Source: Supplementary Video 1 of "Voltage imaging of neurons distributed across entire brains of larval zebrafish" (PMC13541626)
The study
The authors build a fast remote-scanning light-sheet microscope and use it to record membrane voltage from neurons in much of the brain of living larval zebrafish, about 200 volumes per second. Fish are 5–6 days old, awake, paralysed, and mounted with the head exposed.

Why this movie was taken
It is a check on the quality of the raw recordings. It shows one cropped region in grey scale. The caption does not name the fish line or depth; in the paper's voltage recordings, neurons throughout the brain express the voltage indicator Positron2-Kv, targeted to the membrane of the cell body and labelled with the dye JF525. The signal reports indicator at neuronal membranes and depends on both voltage and the excitation light reaching the cell. The 515-nm light sheet enters from the left (green arrow). White arrowheads mark a place chosen by the authors. The printed clock runs from 0 to 493.02 ms, about 5 ms per frame. Scale bar 100 µm.

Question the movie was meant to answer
How even is the fluorescence across the illuminated tissue, and does its pattern stay the same or change over time at the marked place?

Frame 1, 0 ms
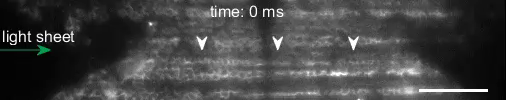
Neurons in this larval zebrafish brain carry Positron2-Kv in their cell-body membranes. In this indicator a voltage-sensing rhodopsin changes the brightness of the attached JF525 dye, and from other work depolarization brightens it. Synaptic inputs and spikes shift voltage within milliseconds, so at about 5 ms per frame a spike would occupy only a frame or so, while slower depolarizations could span several. Each cell's signal also scales with the light reaching it, and that light must first cross skin, vessels and other neurons.

At this first moment, the labelled membranes form a mesh of small rings around dim interiors, clearest at the tissue margin nearest the light's entry, as expected for packed cell bodies. A narrow dim gap running across the beam, near the middle arrowhead, is probably the midline or ventricle, with few labelled somata.

Fluorescence is uneven: bright and dim streaks run along the beam through many cells and continue across the gap. Neurons are unlikely to share a voltage along such straight lines, so structures upstream probably absorb or refract the light. Fixed tissue would cast steady shadows, whereas moving blood cells could make them flicker and mimic voltage changes. The three arrowheads lie along one such beam path; a single frame cannot show whether its light is stable.

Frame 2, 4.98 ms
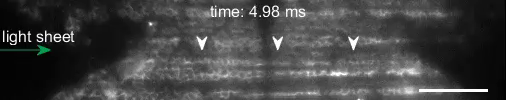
The neurons show no visible change over these 5 ms: the same membrane rings, the same cell-poor gap and the same bright and dim streaks along the beam persist, including at the arrowheads. This excludes a large shift in whatever shapes the light upstream, though not a faint one, because compression repeats much of one frame in the next. It fits fixed tissue, but does not exclude blood cells, which in small vessels would probably move only a few micrometres or less in this time.

The steadiness does not mean the neurons are silent. A spike or synaptic potential typically changes a voltage indicator's brightness by only a small percentage, on top of a large resting signal, so it could pass unseen in raw images. A change in shadowing at the marked path would have to appear over a longer interval.

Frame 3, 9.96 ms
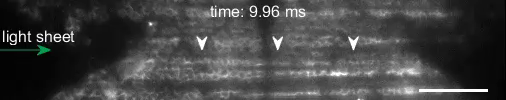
The labelled neurons again show no visible change. By 10 ms the membrane mesh on either side of the cell-poor gap, the gap itself and the streaks through the arrowheads all match the previous frame. The cell bodies also hold their positions, as expected in a paralysed fish, so tissue movement is not altering the signal here. Any small voltage changes could not be seen in any case, because they ride on a large resting brightness and compression repeats much of the picture between these frames.

This steadiness still says little about blood flow. In other work, the heart of a larva at about this age beats roughly two to three times a second (about 160 beats per minute at 4 days; PMC9719527), so 10 ms covers only a few percent of one cycle. Blood cells upstream of the marked path, if there are any, may have barely moved. The full half-second recording should span about one beat or slightly more, giving pulsing flow a better chance to reveal itself as a changing shadow.

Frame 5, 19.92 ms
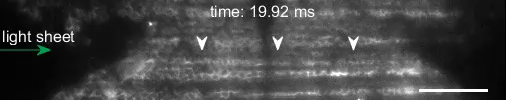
The neurons and the light reaching them still show no visible change. At 20 ms the membrane rings, the cell-poor gap and the streaks along the marked path keep the same pattern, with only grain-level differences beside the middle arrowhead.

The longer span makes this steadiness slightly more informative. In other work, blood cells in larval brain vessels commonly travel at a few hundred micrometres per second up to about a millimetre per second. In 20 ms a fast one could therefore move roughly 10–20 µm, about its own length or more, while a slow one would barely shift. No such cell has visibly altered the marked path so far, so its shading still fits fixed tissue upstream, although slow or paused blood cells remain possible.

The neurons also show no large, shared brightening lasting several frames, but small or single-cell depolarizations could still be hidden.

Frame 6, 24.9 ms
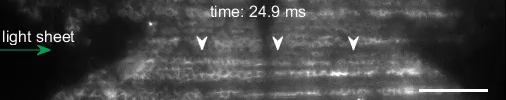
The neurons show no visible change over this 5 ms step. At 25 ms the cell-body membranes just past the cell-poor gap, beside the middle arrowhead, keep the same arrangement of brighter and dimmer patches. The streaks along the marked path also continue unchanged on both sides of the gap, so any blood cells upstream have not visibly altered the light reaching these cells.

The stable resting pattern probably reflects how much indicator each membrane holds and how much light reaches it, neither of which should change much in 25 ms. It gives a baseline for telling later changes apart. A depolarizing neuron should brighten along its own membrane ring, whereas a moving absorber upstream should dim or brighten many unrelated cells together along one beam path. Neither pattern is visible yet, though small voltage signals would still be hidden in these raw images.

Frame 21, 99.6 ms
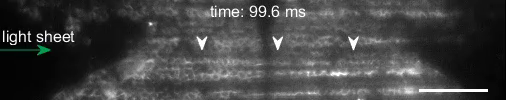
The neurons and their illumination end this 75 ms interval in essentially the state they began it. The membrane rings, the cell-poor gap and the streaks through the arrowheads match. The patch of cell bodies beside the middle arrowhead looks grainier only because the compression that had held the opening frames nearly fixed has relaxed, so this is the first fully refreshed view of the cells. No neuron shows a clear, lasting brightening, and paths beside the arrowheads differ by no more than about 1–2%, so neither the voltage-like nor the shadow-like pattern has appeared.

The longer wait strengthens the case for fixed tissue shaping most of this unevenness. At midbrain flow speeds known from other work, averaging roughly 0.2–0.7 mm per second (PMC3419171), a blood cell could travel about 15–50 µm in 75 ms, enough to leave a narrow light path. Slow or paused cells could still shade it, and a brief, weak shadow could have been missed. The interval probably covers only about a fifth of a heartbeat, so a pulse-linked change could still come later.

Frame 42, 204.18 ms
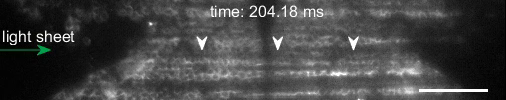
The neurons and the light reaching them look essentially the same after this further 105 ms. The membrane rings, the cell-poor gap and the streaks through the arrowheads keep their layout, and the cell bodies beside the middle arrowhead differ only slightly, within grain. No membrane ring stands out as newly bright, and no beam path has lastingly dimmed or brightened across many cells.

The recording has now probably covered about half a heartbeat, so blood flow upstream may have sped up or slowed without leaving a visible lasting shadow here. This further favours fixed tissue as the main source of the streaks, though brief or weak flicker could be missed by eye. The labelled membranes also show no obvious overall dimming, so the JF525 dye has not bleached noticeably in 204 ms. That leaves a steady resting signal, against which small voltage changes would still need to be extracted cell by cell.

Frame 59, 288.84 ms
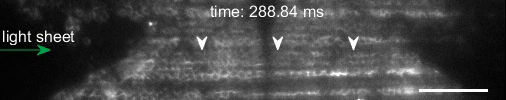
The light reaching some neurons has shifted, while the cell bodies stay in place. From about 269 ms the membranes along the path just below the arrowhead tips brighten together on both sides of the cell-poor gap, and by 289 ms they are about 12% above their earlier level. The gap itself brightens along the same path. Membranes on both flanks dim together by roughly 5–10%, one row level with the arrowheads and one farther below the bright path. The dim rows lie about 12 µm apart near the light's entry and about 30 µm apart on the far side, so the pattern widens as light travels through the brain.

Voltage is a poor explanation: unrelated cells would have to depolarize along one line while their neighbours hyperpolarized along two others. A small object at or upstream of the entry margin, bending or diffracting the beam, would take light from the flanks and add it to the centre. The likely object is a blood cell in a vessel, though none is visible. In other work, passing red cells make zebrafish neurons flicker in step along one light path and in opposition on the next (PMC6158350).

Fixed tissue probably sets most of the streaks, which persist, but something moving now alters the marked path. A rise this large and this slow could pass for depolarization in a single neuron's trace.

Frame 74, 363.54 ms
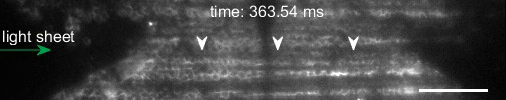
The light reaching the affected neurons has returned to its earlier distribution. The bright path stays near its peak until about 299 ms, falls to about half by 309 ms and is gone by about 329 ms, on both sides of the cell-poor gap. The dimmed membranes on its flanks recover over the same time, and all have held steady since. The cell bodies have not moved.

The bright path and its dim flanks rise and fall together, so one optical cause explains them better than voltage in many separate neurons. The whole pattern also slid a few micrometres toward the arrowheads during the episode, by the same amount on both sides of the gap. Something therefore moved across the beam upstream, at somewhat under 100 µm per second in that direction. Flow in larval midbrain vessels is usually faster, a few hundred micrometres per second (PMC3419171), so a blood cell probably passed mainly through the thickness of the light sheet, or moved slowly.

The disturbance lasted about 55 ms, plausible for one cell crossing, but one episode cannot show whether it follows the heartbeat. The persistent streaks still point to fixed tissue.

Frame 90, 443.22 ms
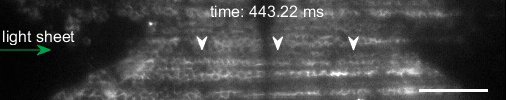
The light reaching the neurons has stayed in its restored pattern. At 443 ms the path just below the arrowhead tips is no longer brightened, the rows of membrane rings on its flanks remain recovered on both sides of the cell-poor gap, and no path near the arrowheads has varied by more than about 1%. Beside the middle arrowhead, the cell bodies show only slight differences in contrast, too small to call either a voltage change or a new shadow.

This persistence supports a brief upstream disturbance, probably a passing blood cell, over a lasting shift of the tissue or the beam. It also argues against bleaching, because the dimmed membranes recovered and have held their brightness for more than 100 ms.

Whether the heartbeat drove the episode remains open. At two to three beats per second, the next pulse-linked repeat would fall roughly 330–500 ms after the peak near 289 ms, beyond the end of this recording, so its absence so far does not count against a cardiac rhythm.

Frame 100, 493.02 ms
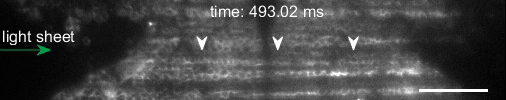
The neurons and their illumination end the recording without a further visible change. At 493 ms the path just below the arrowhead tips and the rows of membrane rings on its flanks keep their restored brightness on both sides of the cell-poor gap, and the cell bodies beside the middle arrowhead differ only by grain. The recovery has held for about 160 ms, so the episode near 289 ms was a temporary redistribution of light among those cells, not bleaching or lasting tissue movement.

Over half a second, the unevenness seems to have two sources. Persistent streaks probably come from fixed tissue that absorbs or bends the light, together with differences in indicator between cells. The one transient at the marked path probably came from a blood cell upstream, though none was seen. In the study's companion recordings, moving stripes vanish after BDM and return on recovery, while fixed streaks remain. BDM stops the zebrafish heart (PMC4915066), which supports blood flow as the cause of such stripes, although it has other targets too.

Because the transient lasted about a dozen frames, it could pass for a slow depolarization in one neuron's trace; its spread along the beam through separate cells, with opposite changes alongside, is what argues against voltage. No spike or synaptic response stands out above the noise, which does not mean the neurons were silent.

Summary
Neurons in this larval zebrafish brain carry Positron2-Kv in their cell-body membranes, so packed somata appear as a mesh of rings. Each cell's brightness depends on its voltage, its indicator content and the light left after the beam crosses upstream tissue. From 0 to about 264 ms the neurons showed no clear change, although compression of the first 80 ms or so could hide faint ones. Bright and dim streaks ran along the beam through many cells and continued beyond a cell-poor gap, probably the midline or ventricle. Fixed tissue that absorbs or bends light probably causes most of this pattern.

From about 269 to 324 ms, membranes along the path just below the arrowhead tips brightened by up to about 12% on both sides of the gap, while rows on both flanks dimmed by roughly 5–10%. The pattern widened with distance from the light's entry, slid a few micrometres toward the arrowheads and vanished by about 329 ms. The cells stayed in place and showed no obvious bleaching. A blood cell passing upstream and bending or diffracting the beam is the likely cause, but none was seen. No spike or synaptic response stood out, which does not mean the neurons were silent.

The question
The movie answers this well for one brief event. The fluorescence is uneven: streaks along the beam are present at 0 ms and keep their layout at 99.6, 363.54 and 493.02 ms. At the marked place the pattern is not constant: a bright path with two dim flanks is near its peak at 288.84 ms, absent at 204.18 ms and gone again by about 329 ms. Its spread along the beam through separate cells, and its opposite changes side by side, favour changing light over voltage. In the study's companion movie, moving stripes disappear after BDM and return on recovery, while fixed streaks remain; BDM stops the zebrafish heart (PMC4915066), so blood flow is the best candidate. This movie does not itself identify the moving structure or show whether the event recurs, and it holds too few heartbeats to test for a cardiac rhythm.

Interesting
1. The transient is a bright path between two dim ones that spreads like a fan. A simple absorber would mainly cast a shadow, so the object probably bent or diffracted light. I am confident the cause was optical and fairly sure it was a blood cell. Imaging labelled red blood cells upstream at the same time would test this more directly than BDM, which also affects other muscles and some ion channels (PMC4915066).

2. Neighbouring membrane rings differ in brightness even within one streak, and these differences persist. They could reflect indicator content, dye uptake or resting voltage; I favour the first two, with low confidence. A voltage-insensitive membrane label in the same cells, or illumination from the opposite side, would help separate these from shading.

3. The cell-poor gap stays dim, yet streaks continue across it and the transient crossed it, brightening the gap itself by about 6%. It probably contains few labelled somata, as a ventricle or midline would, and still transmits light. I am fairly confident about the transmission, less so about its identity. A nuclear or ventricular dye, or registration to a brain atlas, would settle it.

